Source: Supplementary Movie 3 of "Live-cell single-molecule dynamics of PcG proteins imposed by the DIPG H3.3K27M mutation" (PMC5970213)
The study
The authors track single molecules of Polycomb proteins (Cbx7, Ezh2, Eed) in live cell nuclei to measure how they move and interact with chromatin, and test the effect of a histone H3.3 mutation found in childhood brainstem tumours.

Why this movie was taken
It is raw tracking data for Cbx7 in wild-type mouse embryonic stem cells, without the histone mutation. Cells stably express HaloTag-Cbx7 at basal level (no doxycycline). A small subset of the molecules is labelled with the dye JF549, shown here in green; each spot is meant to be one labelled molecule. Imaging is by inclined thin-sheet (HILO) illumination, 100x objective, 30 ms exposure, single panel, no nuclear marker. There are 200 frames. The printed clock appears misformatted: it runs from 00:00 to 39:30 'ms', which fits 30 ms per frame (0 to 5970 ms) shown as minutes:seconds with the hour dropped. Scale bar 2 µm.

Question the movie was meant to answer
How do individual Cbx7 molecules move in the living nucleus, and do they all behave alike?

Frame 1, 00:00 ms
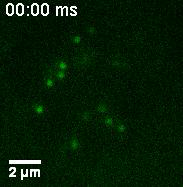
Cbx7 is a chromatin-reading subunit of Polycomb repressive complex 1 (PRC1), which helps keep developmental genes silent in embryonic stem cells. From other work, PRC2, with Ezh2 and Eed, deposits H3K27me3, and Cbx7's chromodomain recognises that mark. The chromodomain also binds DNA and RNA, while its C-terminal Cbox joins it to PRC1. Cbx7 must therefore find its sites by alternating diffusion through the nucleoplasm, brief probing of chromatin and longer binding. With H3.3 unmutated, this cell gives the normal baseline, and sparse JF549 labelling of HaloTag-Cbx7 makes individual molecules separable; most Cbx7 is unseen.

At the start, the labelled Cbx7 already looks mixed. About ten to thirteen molecules are scattered over roughly 5 by 7 µm, a spread compatible with one nucleus, though its edge is unmarked. Several are compact, including three neighbours in a loose row and a bright one nearby, so they barely moved during the 30 ms exposure and are probably chromatin-bound. Others are faint and smeared; a freely diffusing protein can travel about half a micrometre in that time, but molecules out of focus would look similar. One frame cannot separate these, nor show that the row is a Polycomb cluster. Persistence in place over the coming frames will test binding.

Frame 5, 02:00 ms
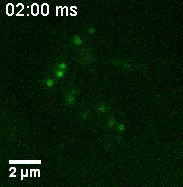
Cbx7 is now showing at least two kinds of behaviour, and the persistence test supports binding. The row of three, the molecule nearest its upper end and the close pair across the nucleus stay almost in place for 120 ms, when free protein would probably wander about a micrometre. These molecules are most likely held on chromatin; shifts of 0.1-0.2 µm in a few fit local chromatin motion or localisation error. Several faint molecules also stay put, so their dimness more likely reflects depth than diffusion.

Other Cbx7 is mobile. The smeared molecule at the lower end spreads, shifts by roughly 0.3 µm and is lost within two or three frames, while a blurred one appears beside the row only in the last frame, probably passing through the thin light sheet.

The bright isolated molecule holds position, dims at 60 ms and is gone by 90 ms. Dissociation or JF549 bleaching could explain this, and the late newcomer cannot be linked to it.

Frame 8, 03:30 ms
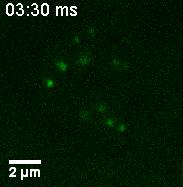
The bound Cbx7 population is persisting but losing members. Two of the original row and the close pair across the nucleus have now stayed within about 0.1 µm for 210 ms, strengthening the case for chromatin binding. The middle molecule of the row, fixed until 120 ms, is gone at 150 ms without drifting or dimming first. Such a one-step loss fits JF549 bleaching or release from chromatin followed by rapid escape; the movie cannot say which.

The blurred newcomer shows mobile Cbx7 more clearly: it shifts roughly 0.6 µm in one frame, then disappears by 180 ms, most likely by diffusing out of the light sheet.

Other changes are ambiguous. The molecule above the row dims in place, perhaps through a depth shift or loss of an overlapping label. The row's upper molecule gains a shoulder from 180 ms, which could be local chromatin motion or a second molecule arriving. The central haze stays nearby and tightens at 210 ms, suggesting a slow, defocused molecule nearing focus.

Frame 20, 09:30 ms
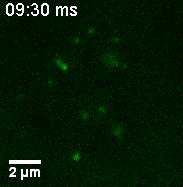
Cbx7 is turning over within a pool that otherwise holds its places. Several faint molecules at the top of the field and in the lower half have kept position since 210 ms, so chromatin binding lasting several hundred milliseconds is likely. One of the close pair is gone by 240 ms, while its partner stays until 510 ms, then blurs and begins to shift. The row's lower molecule keeps full brightness to 540 ms, then falls to a trace at 570 ms within one 30 ms step; bleaching or release during that exposure fits better than a gradual depth shift.

New molecules replace some losses. One near the top holds still from 390 ms. Another, at the bottom, hops 0.3-0.5 µm between views while smeared, then becomes compact at 570 ms, perhaps caught by chromatin.

The row's upper signal stretches into two lobes about 0.5 µm apart, favouring two molecules. The central haze wanders, fades and re-forms rather than settling into focus, so my earlier reading looks doubtful; mobile or successive molecules fit better.

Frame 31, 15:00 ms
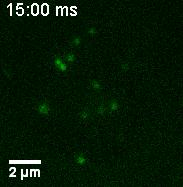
Cbx7 appears to change site: the surviving member of the close pair, which held its first place until 510 ms, slides about 0.6 µm in steps of 0.1-0.2 µm, blurring on the way, and becomes compact again by 600 ms. It then stays within about 0.15 µm until 780 ms and is gone at 810 ms. Release, a short local move and rebinding would fit, but displacement of the chromatin itself with a change in depth could look the same, and bleaching could mimic the end.

The bottom molecule remains compact but creeps about 0.4 µm over 330 ms, far slower than free protein should, fitting attachment to locally moving chromatin. Another appears centrally at 660 ms and stays in place, dimmer after 720 ms.

Longer-lived binding continues. The row's two lobes stay about 0.45 µm apart, strengthening the two-molecule reading, and the two faint lower molecules and two at the top keep their positions. The newer near-top arrival, held since 390 ms, is lost after 780 ms, and the row's lower molecule has disappeared.

Mobile Cbx7 still passes through: one signal about 1 µm from the central newcomer at 690 ms reappears 0.5 µm farther on at 750 ms and is gone by 810 ms. Fresh arrivals at 900 ms, including one near the pair, cannot yet be classified.

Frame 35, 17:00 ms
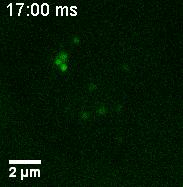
A Cbx7 molecule is exploring one neighbourhood at an intermediate pace, between free passage and stable binding. The newcomer beside the pair shifts about 0.4 µm, slows to 0.1-0.3 µm steps, then moves another 0.5 µm at 1,020 ms, ending next to the pair's upper lobe. Repeated brief chromatin contacts or local crowding could slow it; closeness at this resolution does not prove binding, and successive molecules could mimic one path.

The pair itself stays fixed. The two lower molecules and one at the top also hold their places, so stable binding now extends towards a second for the longest-lived signals.

Other Cbx7 is lost. A molecule in the left part of the nucleus spreads after one large step and fades within 60 ms, as expected for diffusion out of focus. The bottom molecule dims and is gone by 990 ms; the uppermost vanishes abruptly by 1,020 ms, through bleaching or release. The central one, steady until 960 ms, shifts about 0.25 µm, blurs and dims, perhaps loosening its hold or changing depth.

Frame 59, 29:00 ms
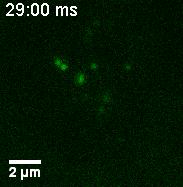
Cbx7 is sorting more clearly into molecules that stay put and molecules that visit. The pair keeps its spacing of about 0.5 µm and its place through 1,740 ms, so these two are probably stably engaged with chromatin, and bleaching makes that time only a minimum. The faint molecule across the nucleus has stayed within about 0.3 µm since the start, over 1.7 s. The one near the top also held from the start, to 1,710 ms, and vanishes in one step at 1,740 ms; one lower molecule did so at 1,110 ms, and the other is still in place but fainter at 1,740 ms. Abrupt loss fits bleaching or release.

The explorer that ended beside the pair is gone by 1,140 ms, so its closeness did not become lasting binding. A broad smear at 1,260 ms tightens at 1,290 ms and is almost lost by 1,320 ms; a haze about 0.5 µm away at 1,350 ms then sharpens by 1,410 ms, its steps shrinking to 0.2-0.3 µm, before disappearing by 1,470 ms. Mobile Cbx7 pausing briefly would fit, though a second smear was present and the gap leaves the link uncertain.

A compact arrival right of the pair at 1,620 ms, missing at 1,650 ms, lies about 0.3 µm away to 1,740 ms, suggesting retention if it is the same molecule. A bright molecule beside the pair at 1,680 ms moves 0.75 and then 0.3 µm to lie below it, so it is mobile rather than newly bound.

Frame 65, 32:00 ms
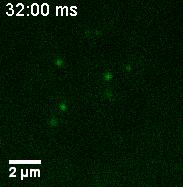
Cbx7 keeps a stable core while visitors come and go, and the bound pair now loses one member. Both lobes hold place and spacing to 1,890 ms, when both dim; at 1,920 ms only the upper remains, unmoved. One lobe going without the other strengthens the two-molecule reading; bleaching or release followed by escape could explain the loss. The lost lobe had been in place since the start, so it was probably bound for about 1.9 s. The molecule across the nucleus is equally long-lived, still within about 0.3 µm of its first position at 1,920 ms. The faint lower molecule, also there from the start, is gone by 1,770 ms.

The bright newcomer below the pair broadens at 1,770 ms and is gone by 1,800 ms, suggesting a brief visit ending in diffusion or defocus. The arrival to the pair's right wanders about 0.4 µm, flickers and is lost by 1,860 ms, so my earlier suggestion of retention looks weak; intermediate mobility or successive molecules also fit.

In the lower left, a molecule appearing at 1,860 ms sharpens over 60 ms but still shifts 0.2-0.3 µm per frame, so it may be slowing without yet being held. Arrivals first seen at 1,920 ms remain unclassified.

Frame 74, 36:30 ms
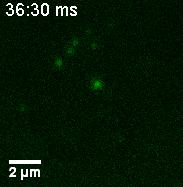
Cbx7 now shows a search that ends beside a possible new site. The compact molecule in the right part of the nucleus is already moving, 0.4 and 0.3 µm per frame to 1,980 ms, so it was at most loosely held. It then shifts about 1 µm by 2,010 ms, where it broadens, and a dim, smeared signal wanders in steps of 0.15-0.6 µm until 2,160 ms. If this is one molecule, it is diffusing and making only brief contacts. The brighter, more compact signal 0.8 µm away at 2,190 ms could be its next stop or a separate arrival; one view cannot show binding.

The pair's surviving upper member, on the opposite side, stays within about 0.1 µm throughout and has now been in place for about 2 s, so stable binding coexists with this search. The long-held molecule across the nucleus is lost at 1,950 ms in one step, through bleaching or release.

The lower-left molecule stays within about 0.3 µm to 2,040 ms and is gone by 2,100 ms, supporting brief engagement of about 180 ms, though bleaching could have ended it. The smear beside it spreads and disappears by 2,040 ms, as mobile Cbx7 would. Faint arrivals near the stable molecule are too recent to classify.

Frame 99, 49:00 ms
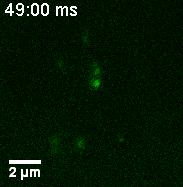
Cbx7 is now showing strong retention while the rest of the labelled pool thins out. The bright molecule that had just appeared at 2,190 ms stays within about 0.1 µm to 2,940 ms, so it is most likely chromatin-bound for at least 750 ms. If it was the earlier wanderer, it was recaptured after a search, but a separate molecule arriving fits equally well.

The pair's surviving member on the opposite side keeps its place but fades gradually from about 2,430 ms to a bare trace at 2,940 ms, in position for about 2.8 s since its lobe first appeared; a depth change seems more likely than single-step bleaching. Nearby, one faint arrival tightens by 2,220 ms about 0.15 µm from the place the near-top molecule vacated at 1,740 ms, and is lost by 2,400 ms. It could be rebinding at one site or chance overlap. Another compact molecule holds from 2,250 to 2,460 ms and is gone at 2,490 ms, consistent with brief engagement or bleaching.

A diffuse molecule in the lower nucleus stays within about 0.2 µm from about 2,370 ms, so its blur probably reflects depth rather than mobility. New signals at 2,940 ms, including one beside the bright molecule, remain unclassified.

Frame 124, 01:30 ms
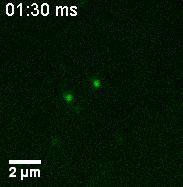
Cbx7 is now showing its two extremes side by side: one molecule firmly retained while others search. The bright molecule stays within about 0.1 µm to 3,690 ms (the clock has wrapped past its hour), extending its probable chromatin binding to at least 1.5 s. The diffuse lower-left molecule also keeps its place.

A second molecule appears as a shoulder on the bright one at 3,450 ms, is only a haze at 3,480 ms and is compact about 0.9 µm away at 3,510 ms. From there it can be followed in every frame: steps of 0.2-0.3 µm to 3,600 ms, one of about 0.65 µm at 3,630 ms, then less than 0.3 µm per frame to 3,690 ms, ending 2 µm away. So it passed the occupied site without being retained and moves slowly between longer hops, as repeated brief contacts with chromatin would produce. Its last position is too recent to call bound.

The neighbour seen at 2,940 ms is gone by 2,970 ms, another brief visit. Two compact arrivals at about 3,390 ms differ: one at the left stays within about 0.3 µm until 3,480 ms, while one above the bright molecule holds for two frames, then shifts about 0.5 and 0.3 µm and fades. Brief contact followed by diffusion or defocus would fit both.

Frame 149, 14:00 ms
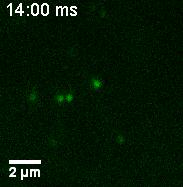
Cbx7 now occupies several long-lived sites at once, and the molecule that searched its way in has been captured. After reaching its place by 3,690 ms, it stays within about 0.1 µm through 4,440 ms, so its steps of up to 0.65 µm gave way to probable chromatin binding. The long-held bright molecule extends its stay to at least 2.25 s. The diffuse lower-left molecule also holds, a faint one at the top edge keeps its place from 4,170 ms, and a faint one at lower right brightens in place, probably by shifting towards focus.

Another Cbx7 arrives beside the captured molecule at 4,110 ms and stays about 0.5 µm away until 4,440 ms. They could share a Polycomb-rich region, but chance proximity fits too.

A second search also ends in a hold. Below the bright molecule, a haze jumps by up to 1 µm between frames from 3,900 ms; from 4,080 ms one signal can be followed in steps of 0.2-0.4 µm, and from 4,170 to 4,380 ms it sits within about 0.15 µm, compact at first, before loss at 4,410 ms. This looks like a brief capture of about 0.2 s, with bleaching or release at its end.

Others only visit. A molecule below the captured one moves 0.1-0.3 µm per frame and is gone by 3,870 ms. At the left, a smear shifts about 1 µm in 120 ms, as mobile Cbx7 could.

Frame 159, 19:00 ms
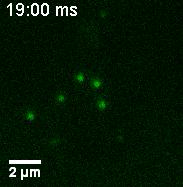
Cbx7 is holding some established sites while several molecules search around them. The long-held bright molecule is unmoved through 4,740 ms, extending its probable binding to about 2.55 s. In the neighbouring pair, the molecule captured at 3,690 ms holds to 4,590 ms and disappears in one step at 4,620 ms, after about 0.9 s; the later arrival beside it stays. Bleaching or release could end the first.

Farther up, a streak at 4,500 ms becomes compact at 4,530 ms. Two signals follow at 4,560 ms. One moves away by about 0.6 µm per 60 ms and is gone by 4,680 ms. The other travels 0.6 and 0.7 µm towards the bright molecule, dimming at 4,590 ms and smearing at 4,620 ms, then moves 0.3-0.5 µm per frame beside it without settling. That mover was already present while both pair members were visible, so it is not the lost member; it could be one Cbx7 making brief contacts, and the compact view at 4,530 ms was at most a momentary pause.

The left smear fades. A blurred molecule below its place sharpens by 4,740 ms, while another below the bright one has stayed within about 0.3 µm for 60 ms; both could be early captures. The faint molecule at the top edge still holds, for about 0.6 s.

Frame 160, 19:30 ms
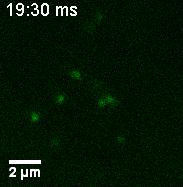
The longest-held Cbx7 almost vanishes for this frame: the bright molecule, fixed for about 2.55 s, falls within one 30 ms step to a faint haze with about 15% of its light. A dye blink, bleaching, release from chromatin or a sudden depth shift would all look like this, and one dark frame cannot show that the site has been vacated; the next frames will show whether it returns.

A smeared signal now lies about 1.3 µm away, beside the molecule below. It could be the released Cbx7, but that would be a very long step, so an unrelated arrival seems at least as likely. The lower molecule shifts only about 0.1 µm, still supporting capture.

The neighbour that never settled moves another 0.3 µm and broadens, fitting mobile Cbx7 making at most brief contacts. The left molecule stays compact but shifts about 0.3 µm, so my suggestion of its early capture looks weaker. The remaining pair member and the two faint lower molecules hold, so stable binding persists elsewhere.

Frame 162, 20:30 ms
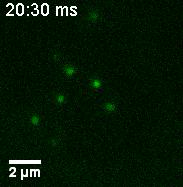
The longest-held Cbx7 is back: a bright, compact signal occupies its site, within about 0.1 µm and at its former brightness, at 4,800 and 4,830 ms. A brief dye blink or depth shift is simplest, implying one binding event of about 2.6 s, though another Cbx7 taking the same site within 30 ms is possible.

The nearby wanderer now looks caught. It shifts about 0.4 µm by 4,800 ms, then tightens and stays within 0.1 µm, close to where a moving molecule was compact at 4,530 ms. This suggests arrest on chromatin, perhaps at a place it had already tested; one still interval could also be a pause.

Below the bright molecule, the candidate early capture is gone by 4,800 ms, so any binding was short. The smear beside it takes steps of about 0.4 µm and becomes more compact, slower than free passage and perhaps probing chromatin.

The remaining pair member, the later of the two to arrive, is unmoved at about 0.7 s, and the lower-left molecule holds faintly. The lower-right one drops out by 4,830 ms, but it has flickered in place before, so this need not be a loss.

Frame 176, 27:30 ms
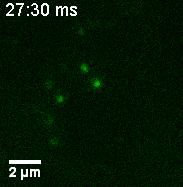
Cbx7 keeps its long-lived sites occupied while shorter encounters end around them. The bright molecule stays within about 0.1 µm through 5,250 ms, making its probable binding at least 3 s, and the remaining pair member reaches about 1.1 s. The lower-left molecule also holds.

The wanderer lingers rather than leaving at once. It stays within about 0.3 µm to 4,950 ms, is almost dark at 4,980 ms, returns at 5,010 ms, dims again to 5,070 ms, and shows compact signals within about 0.4 µm of its place from 5,100 to 5,160 ms before it is lost at 5,190 ms. One molecule rebinding within one neighbourhood for about 0.4 s, or going briefly out of focus, would fit; successive molecules would look alike. The smear below the bright molecule takes two steps of about 0.6 µm, fades and disappears by 4,920 ms, so its probing ended without retention.

The left molecule moves 0.1-0.4 µm per frame to 5,040 ms and later dims, too slow for free passage yet not fixed, perhaps making repeated brief contacts. A visitor above the bright molecule, seen from 4,920 to 5,070 ms, shifts up to 0.6 µm without stopping for long. The faint lower-right signal flickers on and off in place, so my caution about its loss was right.

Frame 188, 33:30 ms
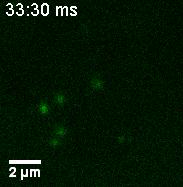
Cbx7 keeps its stable sites while two mobile molecules search nearby. The long-held molecule stays in place through 5,610 ms, extending its probable chromatin binding to about 3.4 s. Its total light, steady until 5,370 ms, falls by nearly half within two frames at 5,400-5,430 ms without moving. That abruptness fits loss of a second, overlapping label or a switch of the dye to a dimmer state better than release or a gradual depth shift, although it also broadens slightly. The remaining pair member reaches about 1.5 s and the lower-left molecule also holds.

To the left, Cbx7 is hazy, then compact at 5,460 ms and again in most later frames, yet it shifts 0.2-0.9 µm between consecutive frames. It alternates between two zones about 0.7 µm apart, never visible in both at once. Compact within exposures but displaced between them suggests hopping between momentary chromatin contacts, unless successive molecules are involved. The molecule above the lower-left site similarly smears and sharpens, shifting up to 0.8 µm without settling.

The compact visitor above the long-held molecule has moved away and is gone by 5,310 ms. The faint lower-right signal, seen at 5,280 ms and again from 5,430 ms, is probably the same flickering molecule.

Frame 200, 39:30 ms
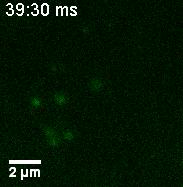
Cbx7 ends the movie as a mixed population: some molecules keep their chromatin sites while others search close by. The long-held molecule and the remaining pair member stay within about 0.1 µm to 5,970 ms, so their probable binding reaches about 3.8 and 1.9 s, minimum times because the recording stops. The first keeps fading and broadening in place, as a depth shift would produce. The lower-left molecule holds too, and a faint one at the top keeps position from 5,730 ms, perhaps newly bound.

At the left, a compact signal appears at 5,760 ms about 1 µm towards the pair member, and from 5,820 ms one moves back in steps shrinking from 0.6 to 0.2 µm. This could be one molecule making repeated brief contacts. However, at 5,940 ms a compact signal reappears near the 5,760 ms place while the left molecule is still visible about 1.4 µm away, so at least two molecules share this area and may account for the apparent long jump. The searcher above the lower-left site jumps about 0.8 µm by 5,700 ms, then takes steps of 0.1-0.3 µm, suggesting transient slowing, before smearing again. The lower-right signal fades out after 5,790 ms, and a final arrival stays unclassified.

Cbx7 molecules therefore do not behave alike, but bound fractions and residence times require analysis of many tracks.

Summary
Cbx7, a PRC1 subunit, must find its chromatin sites by moving through the nucleus, probing and binding. PRC2-made H3K27me3 is one known ligand of its chromodomain. In this movie some labelled molecules held their places while others passed or searched. Several present at the start stayed within about 0.1-0.3 µm for 1-1.9 s, and one lobe of a pair about 0.5 µm apart kept its place from about 0.15 to 2.9 s. One molecule relocated by about 0.6 µm at 510-600 ms and held again until 780 ms. From 2,190 ms one molecule kept its site to the end at 5,970 ms (about 3.8 s), apart from one dim frame at 4,770 ms. A diffuse lower-left molecule held from about 2,370 ms. Another searched in 0.2-0.65 µm steps, was captured by 3,690 ms and held to 4,590 ms (0.9 s); a neighbour that arrived at 4,110 ms stayed to the end. Meanwhile others moved 0.3-1 µm between views, some pausing. About 11 molecules were visible per frame at first, falling to 4-5 by about 2.5 s, then varying between about 4 and 8, so early losses by bleaching and release were later roughly matched by arrivals.

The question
Partly answered. Cbx7 molecules do not all behave alike: some stay fixed, probably on chromatin (0-1,890 ms; 2,190-5,970 ms), some smear and vanish within a few frames (150-180 ms), and some move at an intermediate pace (900-1,020 ms; 4,740-5,040 ms). In the companion movies histone H2A mostly stays put and the NLS control mostly moves; about 10% of traceable 30 ms Cbx7 steps exceed 0.3 µm, against 3% and 55%. Capture can be followed frame by frame (3,510-3,690 ms; 4,080-4,380 ms). Release is not shown directly, because most bound molecules vanish in one step, as bleaching would also do. Fast molecules blur and leave the thin light sheet, so they are under-represented. Bound fractions, diffusion coefficients and residence times need many tracks; earlier work in these cells found about 29% bound, 49% intermediate and 22% fast Cbx7, with bound times near 0.8 and 7 s (PMC5056789). The H3.3 mutation's effect needs mutant cells.

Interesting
1. Sites may be reused. A molecule held at 660-960 ms lay about 0.1 µm from the site occupied from 2,190 ms, and an arrival at 2,190-2,370 ms lay about 0.15 µm from a place vacated at 1,740 ms. Polycomb-rich regions recapturing Cbx7 would fit. Confidence is low: sites scattered at random over this area would give such overlaps about 0.6 times on average. Test over many cells, alongside a Ring1B or H3K27me3 marker.

2. Searches slow before capture. Before holds of 0.9 and 0.2 s, molecules stayed compact and moved 0.2-0.65 µm per frame near the final site, suggesting repeated brief chromatin contacts. Confidence is moderate for the motion, low for the cause. Test with faster stroboscopic imaging and chromodomain or Cbox mutants.

3. The longest-held signal fell to about 15% of its light for one frame at 4,770 ms and returned in place, then lost nearly half its light at 5,400-5,430 ms. The halving could mean two labelled Cbx7 at one site, but two dyes going dark together is unlikely, so a depth excursion or dye dim states are also plausible. Confidence is high for the events, low for two molecules. Test with two-colour HaloTag labelling, and with H2A-HaloTag as a blinking control.

